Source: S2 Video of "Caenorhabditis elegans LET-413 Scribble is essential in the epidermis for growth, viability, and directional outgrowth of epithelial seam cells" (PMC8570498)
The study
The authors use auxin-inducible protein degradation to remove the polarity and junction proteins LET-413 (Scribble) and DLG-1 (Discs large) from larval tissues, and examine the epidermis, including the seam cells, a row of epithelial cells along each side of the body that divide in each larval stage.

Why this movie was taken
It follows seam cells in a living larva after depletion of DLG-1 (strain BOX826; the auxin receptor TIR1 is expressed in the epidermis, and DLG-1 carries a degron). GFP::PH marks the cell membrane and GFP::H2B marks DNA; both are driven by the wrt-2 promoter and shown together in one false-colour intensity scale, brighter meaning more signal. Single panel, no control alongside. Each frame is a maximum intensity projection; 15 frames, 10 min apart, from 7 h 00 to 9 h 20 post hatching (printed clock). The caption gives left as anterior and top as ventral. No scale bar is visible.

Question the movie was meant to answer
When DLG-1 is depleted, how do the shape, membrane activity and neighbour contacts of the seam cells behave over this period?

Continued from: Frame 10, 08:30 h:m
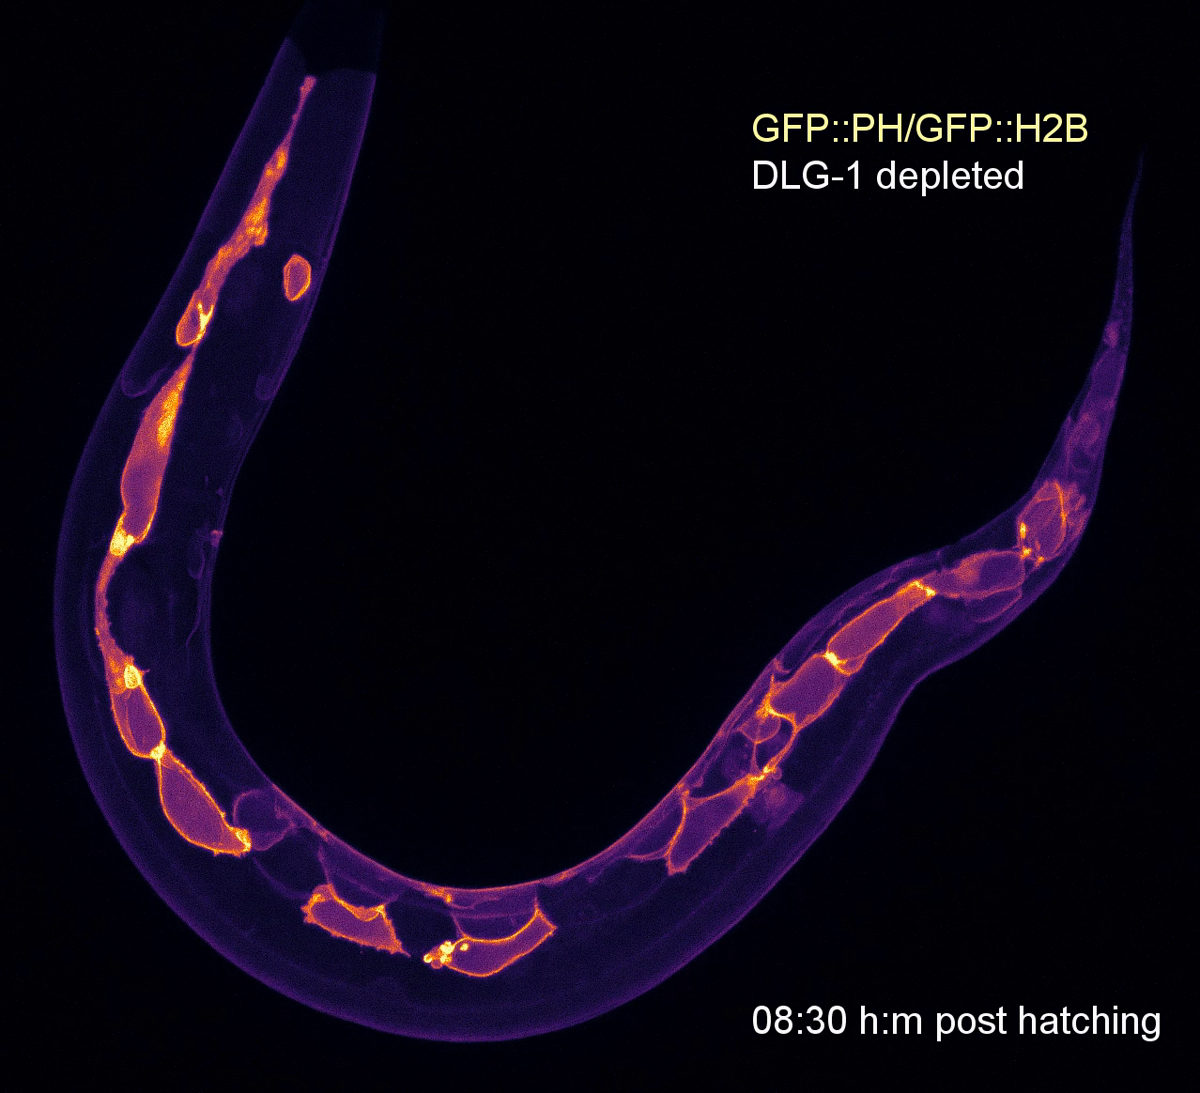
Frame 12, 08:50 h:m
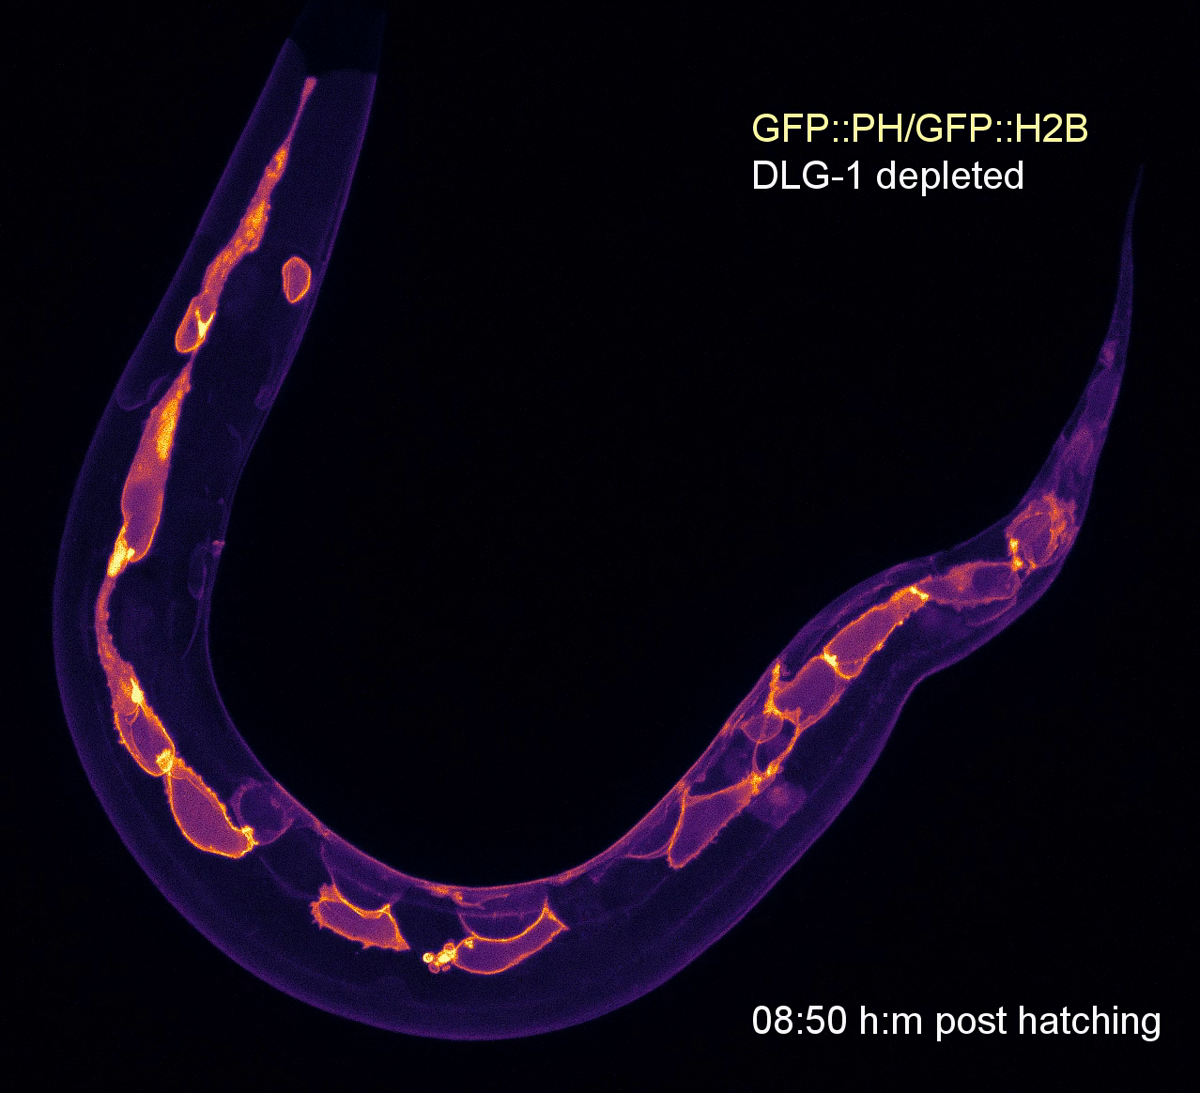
The seam cells now enlarge overlaps with existing neighbours, while closure of the gaps stalls. In front of the lens-shaped cell, the thin cell's ruffled end spreads along its blockier partner's dorsal side as the GFP::PH-rich bulb shrinks to a small pointed patch. The contacts on either side also change from compact knots to longer or broader overlaps. Probably membrane once piled at the tips is being redistributed as the cells slide along each other, though stacked membranes would look similar in projection.

Fine spikes line many free edges, including the lens cell's ventral side and cells farther back, consistent with continued actin-driven protrusion. In the posterior half of the row, a blocky cell pushes its anterior-ventral corner out into a bright arm toward the ventral edge; at 8:30 this was only a short stub. So reach is not confined to the line of the row.

Across the older mid-body gap, the pointed tip and lobed front stay a short distance apart, so the reaching seen at 8:30 has nearly stalled. The lobed cell instead draws its posterior end into a sharper corner toward the next seam cell, across a still wide gap. No contact visibly breaks. Stalling this close to a neighbour differs from the undepleted companion larva, where approaching tips went on to join.

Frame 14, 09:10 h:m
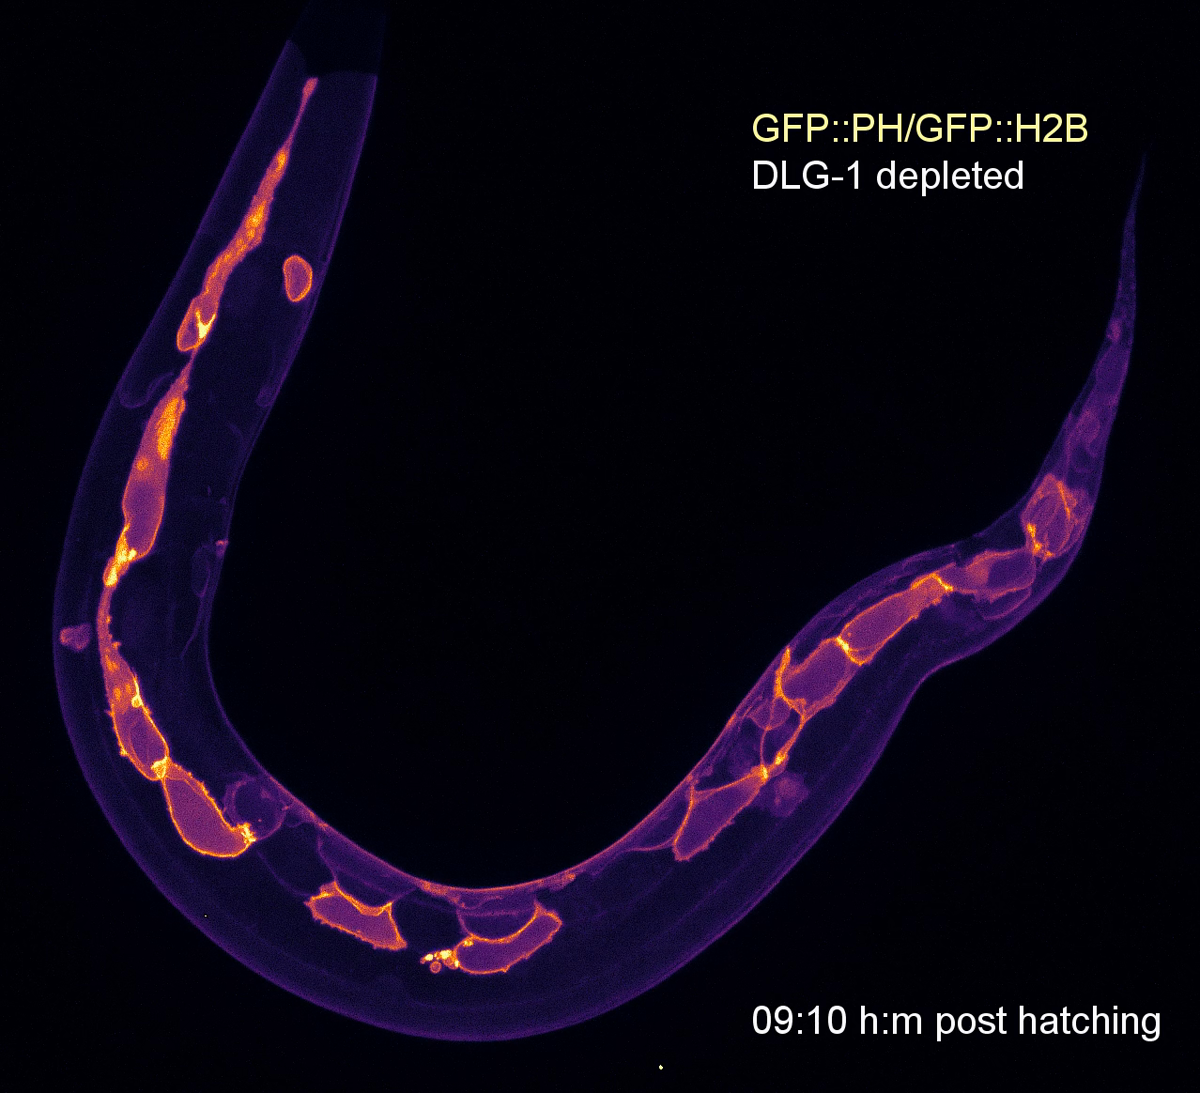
The seam cells hold the contacts they already have, while reaching across the gaps loses ground. In the posterior half of the row, the broad, intensely GFP::PH-labelled border between two blocky neighbours thins modestly; it has fluctuated before, and the tail shifts, so this is only weak evidence of flattening. The anterior face of the more anterior one becomes smoother, while its ventral arm persists, so that extension is more than a flicker. Farther forward, the pointed patch left from the bulb, on the blockier cell in front of the lens-shaped cell, shrinks to a small ring.

Across the older mid-body gap, the lobed front rearranges into a loose string of beads but does not cross, the spiky cell's tip becomes blunter, and the separation widens by about a third. The lobed cell's sharp posterior corner also rounds off, so the reach at 8:50 was transient. Protrusion without stable contact fits repeated extension and retraction.

A small labelled body appears near the dorsal edge, beside the thin anterior cell, where none was visible at 9:00. It could be a cell newly expressing the reporter, a fragment, or material entering the imaged volume. Existing pairs hold together despite DLG-1 depletion, but two hours on, the gaps are still open, far longer than in the undepleted companion larva.

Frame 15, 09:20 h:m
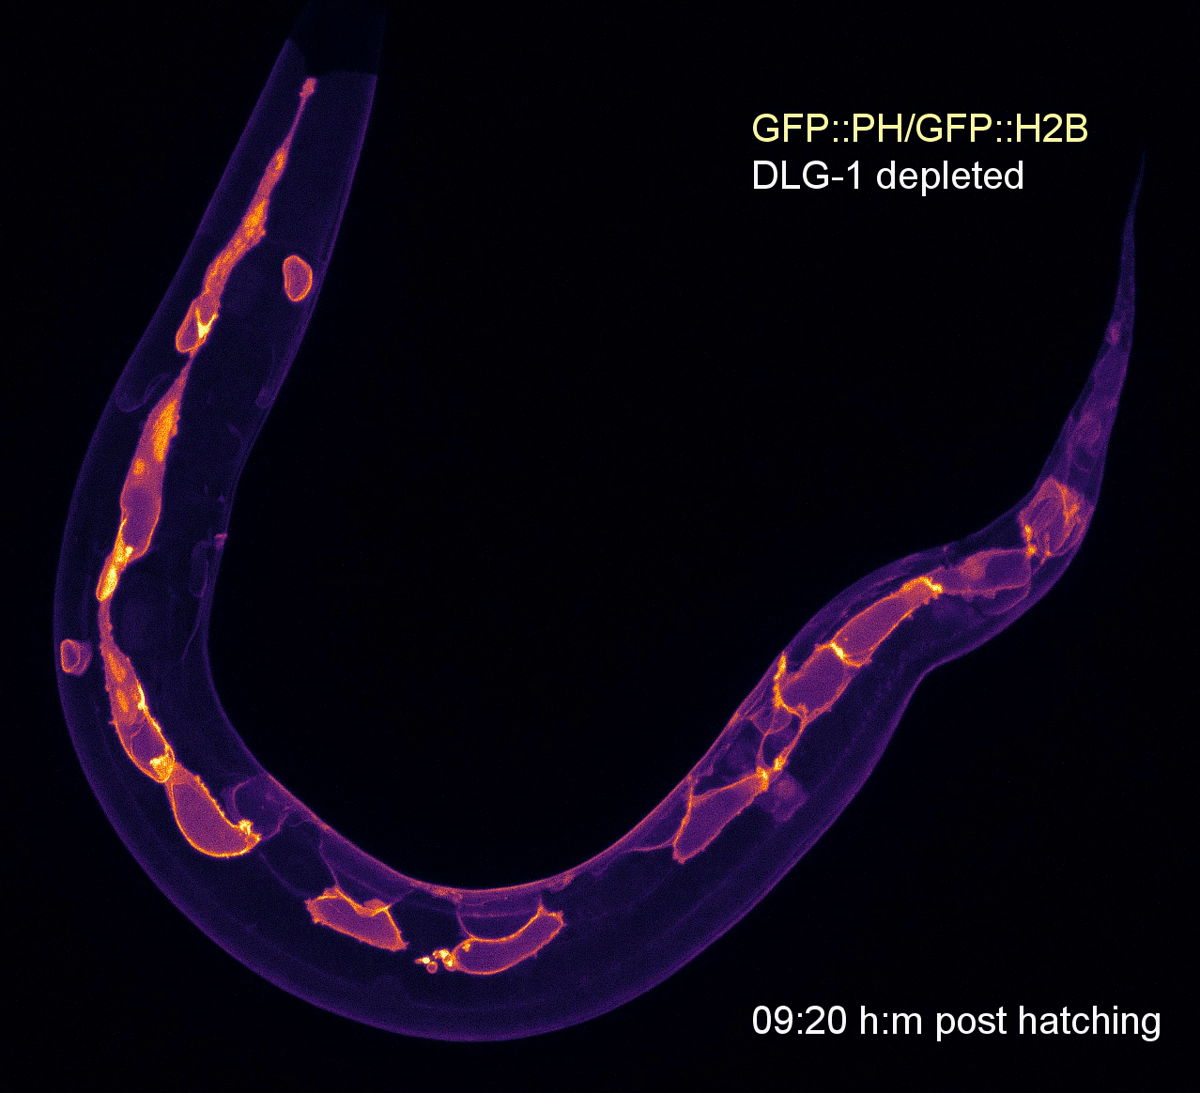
The seam cells keep remodelling existing contacts, and the open gaps do not close. In the anterior half, the small GFP::PH ring left from the old bulb flattens into a streak along the cell edge, supporting gradual redistribution of stacked membrane. This is not uniform tidying, though: the contact just anterior to the lens-shaped cell broadens into a bright, mesh-like overlap, and at the thin cell's other end, the contact with its anterior neighbour lengthens into a smooth, finger-like tip lying over the thin shaft. Probably these ends are still sliding over one another. The labelled body near the dorsal edge resolves into a ring with a second, fainter outline, so it persists, but its identity stays open.

Across the older mid-body gap, the beaded front recovers only slightly, and a narrow space remains. The lens-shaped cell keeps a ragged, GFP::PH-rich posterior tip, but does not bridge the site of the probable fusion.

Over the movie, DLG-1-depleted seam cells remain motile, and no established pair of surviving seam cells clearly separates. Protrusion has not restored a continuous row by 9:20, after 140 minutes, whereas in the companion undepleted larva one comparable gap closed within about 15 minutes through smooth, tapering processes. That points to slowed or failed contact formation, but it rests on one pair in one animal. Residual DLG-1 also cannot be excluded, and this membrane marker does not test junction integrity.

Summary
The seam cells form a row within hyp7. In normal L1 larvae most anterior daughters fuse with hyp7, and the remaining seam daughters extend toward one another to rebuild contacts. Here, the row is already interrupted at 7:00. Where cells touch, GFP::PH reports membrane concentrated at narrow contacts, including an anterior one that swells into a bulb by 7:30. Between 7:40 and 7:50 one mid-body cell drops to near hyp7 level while the hyp7 beside it brightens, probably by fusion, leaving another gap. The cells beside the gaps are spiky or lobed. Across the older gap, the lobed front approaches by 7:20–7:30, withdraws to its starting distance by 7:40–8:10, approaches again by 8:30, then stalls and beads, leaving a small separation at 9:20. The wider gap behind and the newly opened one do not narrow. Meanwhile, surviving contacts enlarge: the bulb shrinks by 8:50 and flattens along its partner by 9:20, while overlaps on either side lengthen or broaden. A posterior blocky cell grows a lasting ventral arm from 8:30 to 8:50. Probably actin-driven protrusion and membrane redistribution underlie these changes.

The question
The movie answers this partly. DLG-1-depleted seam cells largely keep their elongated or blocky shapes, while their ends remodel most. Their membranes stay active, with spikes, lobes and beads, especially at 8:10, 8:50 and 9:20. Surviving pairs stay joined in projection, and several overlaps broaden (8:50, 9:20); the contacts lost at mid-body are explained by the probable fusion (compare 7:30 with 8:10). Reaching cells do not restore a continuous row in 140 minutes. In the paper's companion movie of an undepleted larva, also from 7 h, two seam cells with a gap of similar relative width extend smooth, tapering processes and join within about 15 minutes. The comparison suggests that DLG-1 depletion slows or blocks contact formation and makes free edges more spiky and lobed. It is one pair in one animal, imaged differently, so staging, variation and other effects of the treatment remain possible, and later frames would be needed to tell delay from failure. The frames show neither the degree of depletion nor junction integrity.

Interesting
1. One mid-body cell loses its label after neighbouring gaps already exist (7:30 versus 8:10), so fusion may be staggered along the row. I am fairly confident it fused, because neighbouring hyp7 brightens as it fades; the staggering is a guess. Imaging AJM-1, a cytoplasmic reporter and an EFF-1 reporter every minute, with controls, would test this.

2. Bright GFP::PH patches along the ventral edge at 7:00 mostly fade by 9:20, while seam signal persists. The one beside the fused cell goes between 7:40 and 8:00; the others fade more slowly. In normal L1 larvae P cells retract to the ventral midline while anterior seam daughters move in between them (PMC7181193), so these may be contacts being remodelled. The fading is clear, but the identity is uncertain, and slight rolling could contribute. A P-cell marker viewed ventrally would help.

3. A small labelled body appears near the dorsal edge, beside the thin anterior cell, between 9:00 and 9:10, and looks ring-shaped at 9:20. It could be a shed fragment, a cell newly expressing the reporter, or material entering the imaged volume. My confidence in any one of these is low. Full z-stacks, a nuclear marker in a separate channel and longer tracking would distinguish them.

